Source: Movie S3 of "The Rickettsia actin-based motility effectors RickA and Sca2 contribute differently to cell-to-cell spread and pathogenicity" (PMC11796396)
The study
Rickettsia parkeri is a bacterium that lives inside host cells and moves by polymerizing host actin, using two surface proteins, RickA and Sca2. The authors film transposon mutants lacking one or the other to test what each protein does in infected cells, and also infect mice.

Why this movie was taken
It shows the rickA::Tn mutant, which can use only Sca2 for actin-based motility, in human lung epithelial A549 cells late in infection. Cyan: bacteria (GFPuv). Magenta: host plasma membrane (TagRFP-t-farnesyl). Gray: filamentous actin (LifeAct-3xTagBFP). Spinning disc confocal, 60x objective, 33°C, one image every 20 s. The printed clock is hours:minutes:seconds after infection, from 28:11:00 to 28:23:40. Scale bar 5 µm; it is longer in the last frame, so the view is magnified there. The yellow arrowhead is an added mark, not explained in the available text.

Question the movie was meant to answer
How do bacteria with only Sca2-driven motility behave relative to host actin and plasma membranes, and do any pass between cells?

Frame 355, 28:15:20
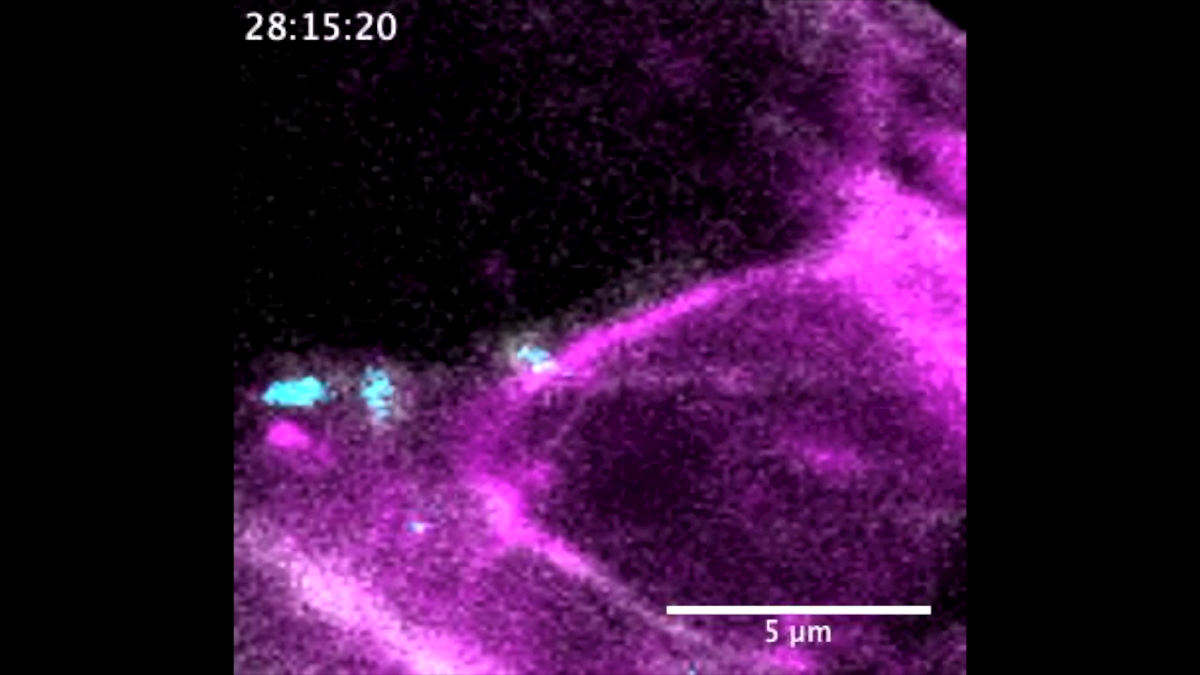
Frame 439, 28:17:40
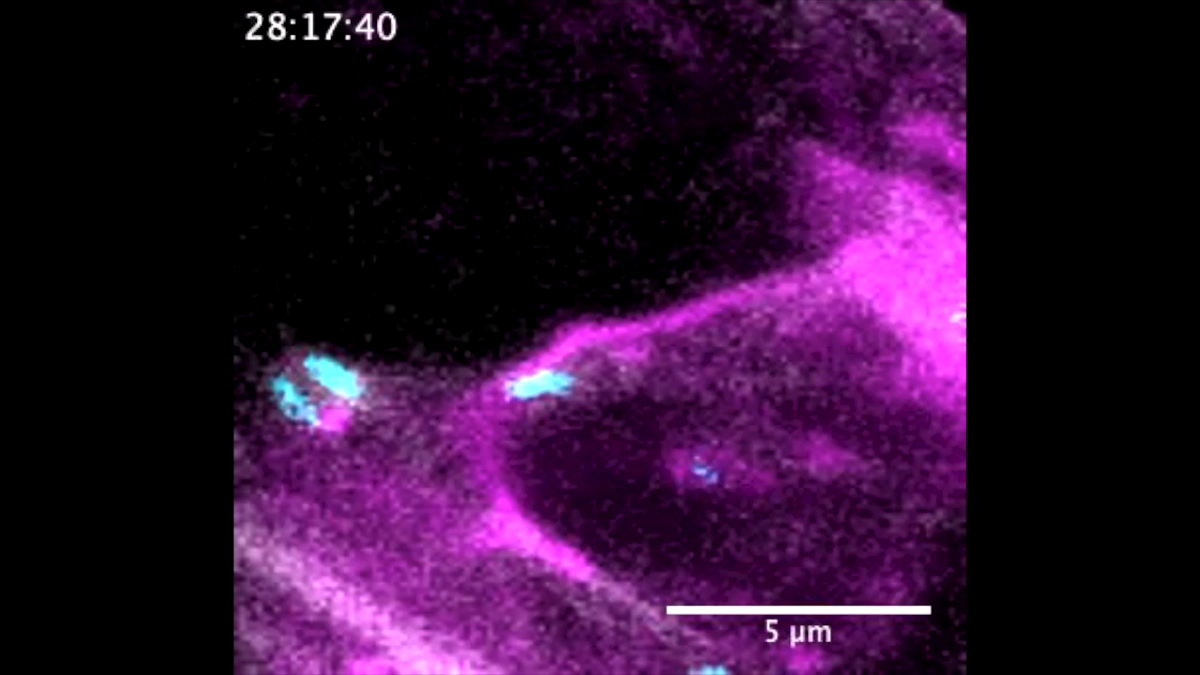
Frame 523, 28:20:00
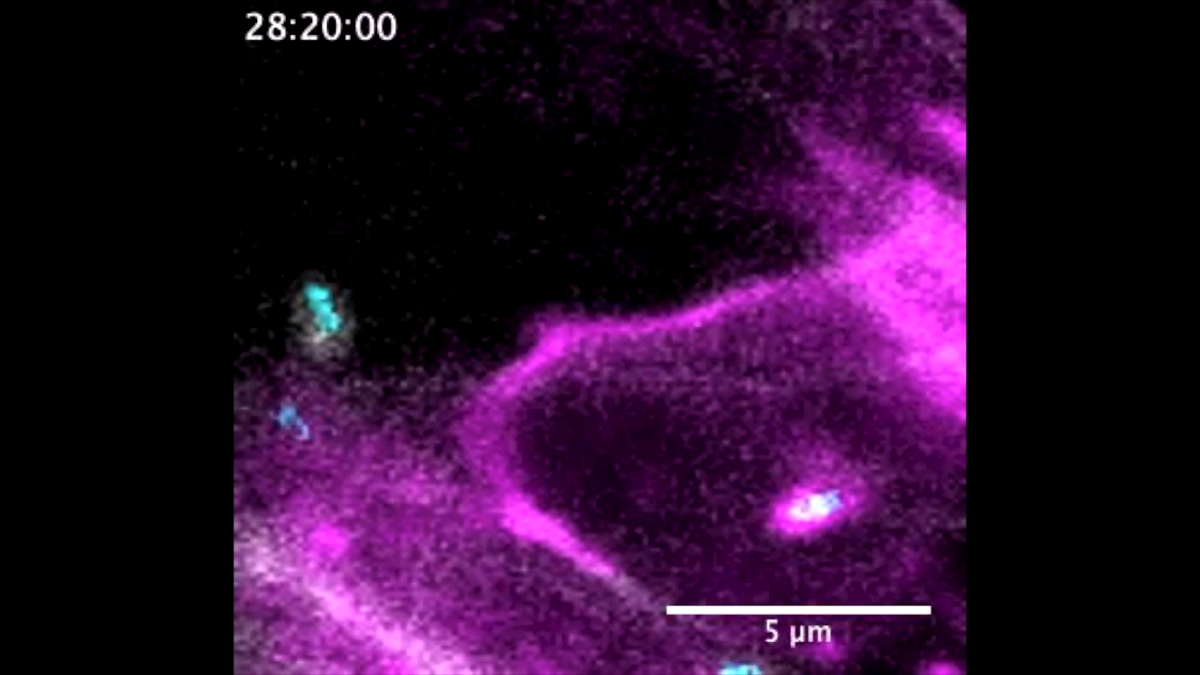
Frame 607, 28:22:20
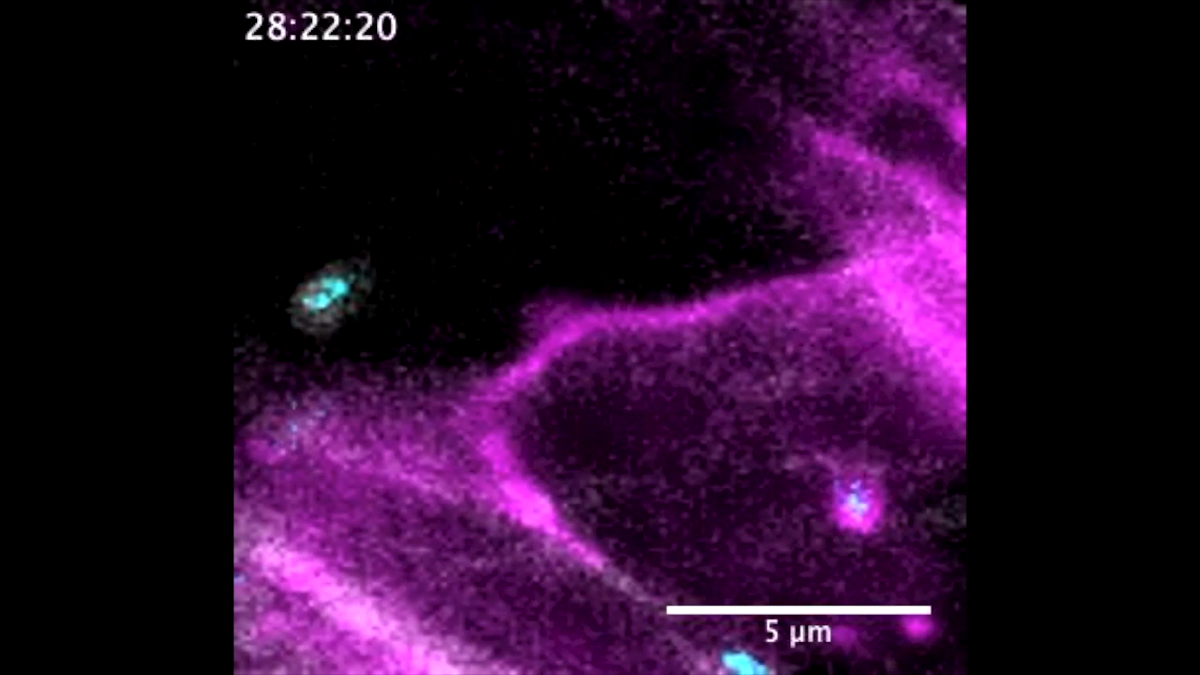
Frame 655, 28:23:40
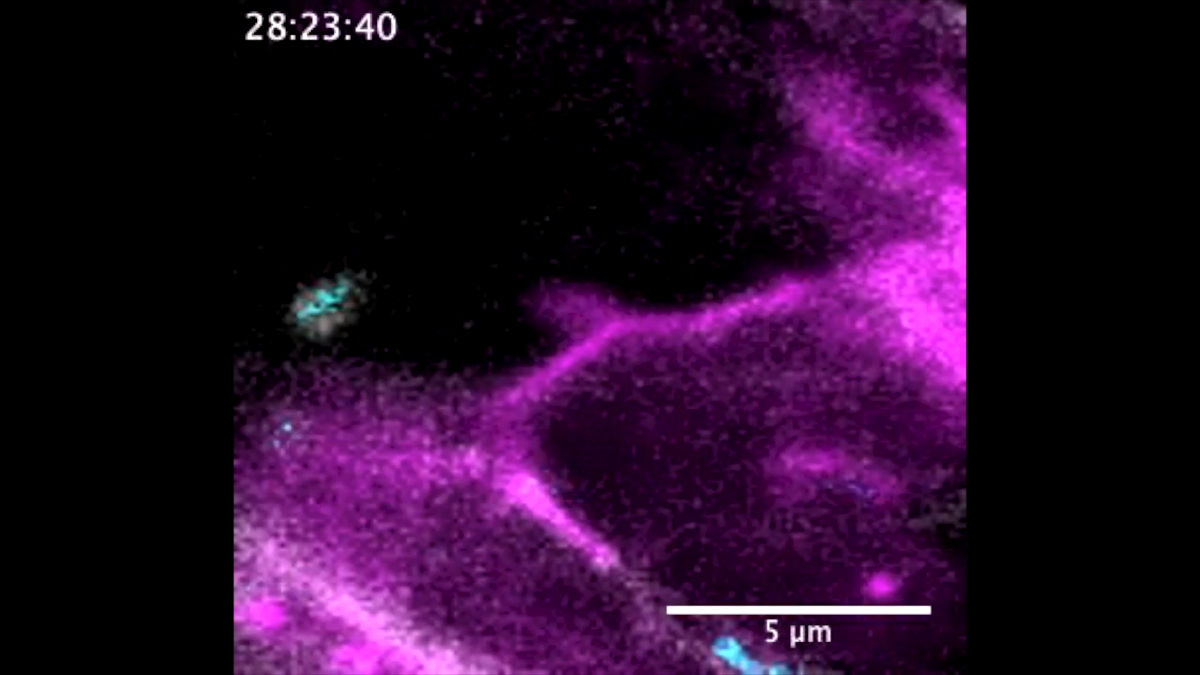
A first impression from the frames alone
A farnesyl-rich bump appears at the apparent entry site after passage and persists to the end. Seen: the border is smooth at 28:15:40. A small knob stands out on its donor-facing side at 28:16:40, stays through the following minutes, and by 28:23:00-28:23:40 extends as a short projection. The notes do not mention it. Inference: it could be a collapsed protrusion neck, excess membrane left after scission, a repair or ruffling site, or new recipient membrane activity triggered by the crossing. A lasting mark at the crossing point would allow entry sites to be located after the event. Coincidence is possible, since cell borders ruffle anyway.

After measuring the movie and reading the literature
Cell edge bulges near where a bacterium crossed
In the single crossing filmed, a small membrane bump appeared about 1 µm from the crossing point a minute later, flattened within another minute, and came back minutes later as a larger faint flap; nothing in the movie shows that the crossing caused it.

The question is whether a bacterium that crosses into a neighbour leaves a mark on the border. There is one such event to study, so no rate can be given. The tests that would decide it cannot be run on these movies: bump counts on crossed and uncrossed border, two-colour membranes and z-stacks.

What is seen: the lead bacterium rests against the border at 28:15:20 and is inside, in a membrane-lined pocket, at 28:15:40 (Fig 3). The border is smooth at first. At 28:16:40 a sharp knob stands on the donor side, 0.8-1 µm from the contact; signal outside the rim jumps from 30 to 76, then falls to 20-29. A low bump, then only a bend, follows. Peaks return weakly, settle 0.4-0.7 µm from the contact from 28:19:40 to 28:22:40, and grow into a faint flap about 1.3 µm tall, whose base ends 1.33 µm from the contact.

Results against the original description: a peak is present in 17 of 22 images, and the gap falls soon after the first knob, so two episodes rather than one lasting bump. The ends of the traced border also peak, in 15 and 10 of 22 images, though they adjoin other signal. The area measure did not separate the first knob from earlier haze. About 0.29 of the traced border lies within 1 µm of the contact, so chance placement would come this close about three times in ten.

What is untested is the cause. A second bacterium lies beneath the site just before and after the knob. Edges in Movies S2 and S4 ruffle with no crossing visibly linked. Movie S1, the one other clear crossing, is not resolved enough at its base. The late flap has no visible actin enrichment; its owner cannot be told because all cells carry the same membrane colour. I favour ordinary border activity (55%), with pushing by the second bacterium and a crossing remnant as minor rivals.

The paper's results, discussion and Figures 2-4 and S1 do not report the bump. The nearest work opened, on Listeria, shows donor membrane collapsing into globular remnants, and on Shigella a tether cut by dynamin 2; neither describes a later border bump in the passages read. What is left as new is one unexplained local bump, of low interest until it is seen at more crossings.

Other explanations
1. Second bacterium pressing or disturbing the cortex beneath the site, about 20%, for the first knob. For: a bright bacterium lies beneath at 28:16:20, 28:17:00, 28:17:20 and 28:17:40, with diffuse grey signal near it. Against: none is in plane at 28:16:40, when the knob is sharpest, and only one appears (28:22:00) near the start of the flap's growth.
2. Remnant of the crossing (collapsed neck or excess membrane), about 15-20%. For: knob 60-80 s after entry, 0.8-1 µm away. Against: flattens then recurs larger, no tether seen, donor and recipient membranes share one colour.
3. Artefact, about 5%: repeated file frames are excluded as the source, since the late flap is in six successive real images. Focus change and drift are not excluded; focus is counted within the leading explanation.

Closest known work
Nearest: PMC12421892 (opened by passages): Listeria spread with donor and recipient membranes in different colours; donor membrane breaks and collapses into a globular structure, and protrusion remnants are associated with the autophagy marker LC3. Same: membrane left after spread. Differs: remnant of protrusion or vacuole, not a bump on the border.
PMC12165337 (opened by passages): Shigella protrusions keep a membrane tether to the donor until dynamin 2-dependent scission. Same: a membrane neck. Differs: no later border bump in the passages read.
PMC11796396 (source, opened): same event, bump unreported.
PMC6974566, PMC8593688 (abstract openings only): caveolin and mDia1 at Listeria invaginations.
Left as new: only the description of one bump near one Rickettsia crossing, with cause untested. The earlier wild-type R. parkeri study (source's reference 16) was not opened; the id I tried was an unrelated text.

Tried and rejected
Claim of a lasting bump: rejected, five of 22 images lack a peak. My own earlier claim of a single outstanding site: withdrawn. Outer-edge kymograph: upset by haze and the overhanging flap, replaced by ridge tracing. Phase correlation and template drift: unreliable. Flap area: reads 0.41 µm2 at 28:15:40, before any bump, and 0.45 at the knob, so it does not support the first knob; contaminated by haze, unequal windows. Pre-contact kymograph rows: saturated by haze and the actin tail, no baseline.

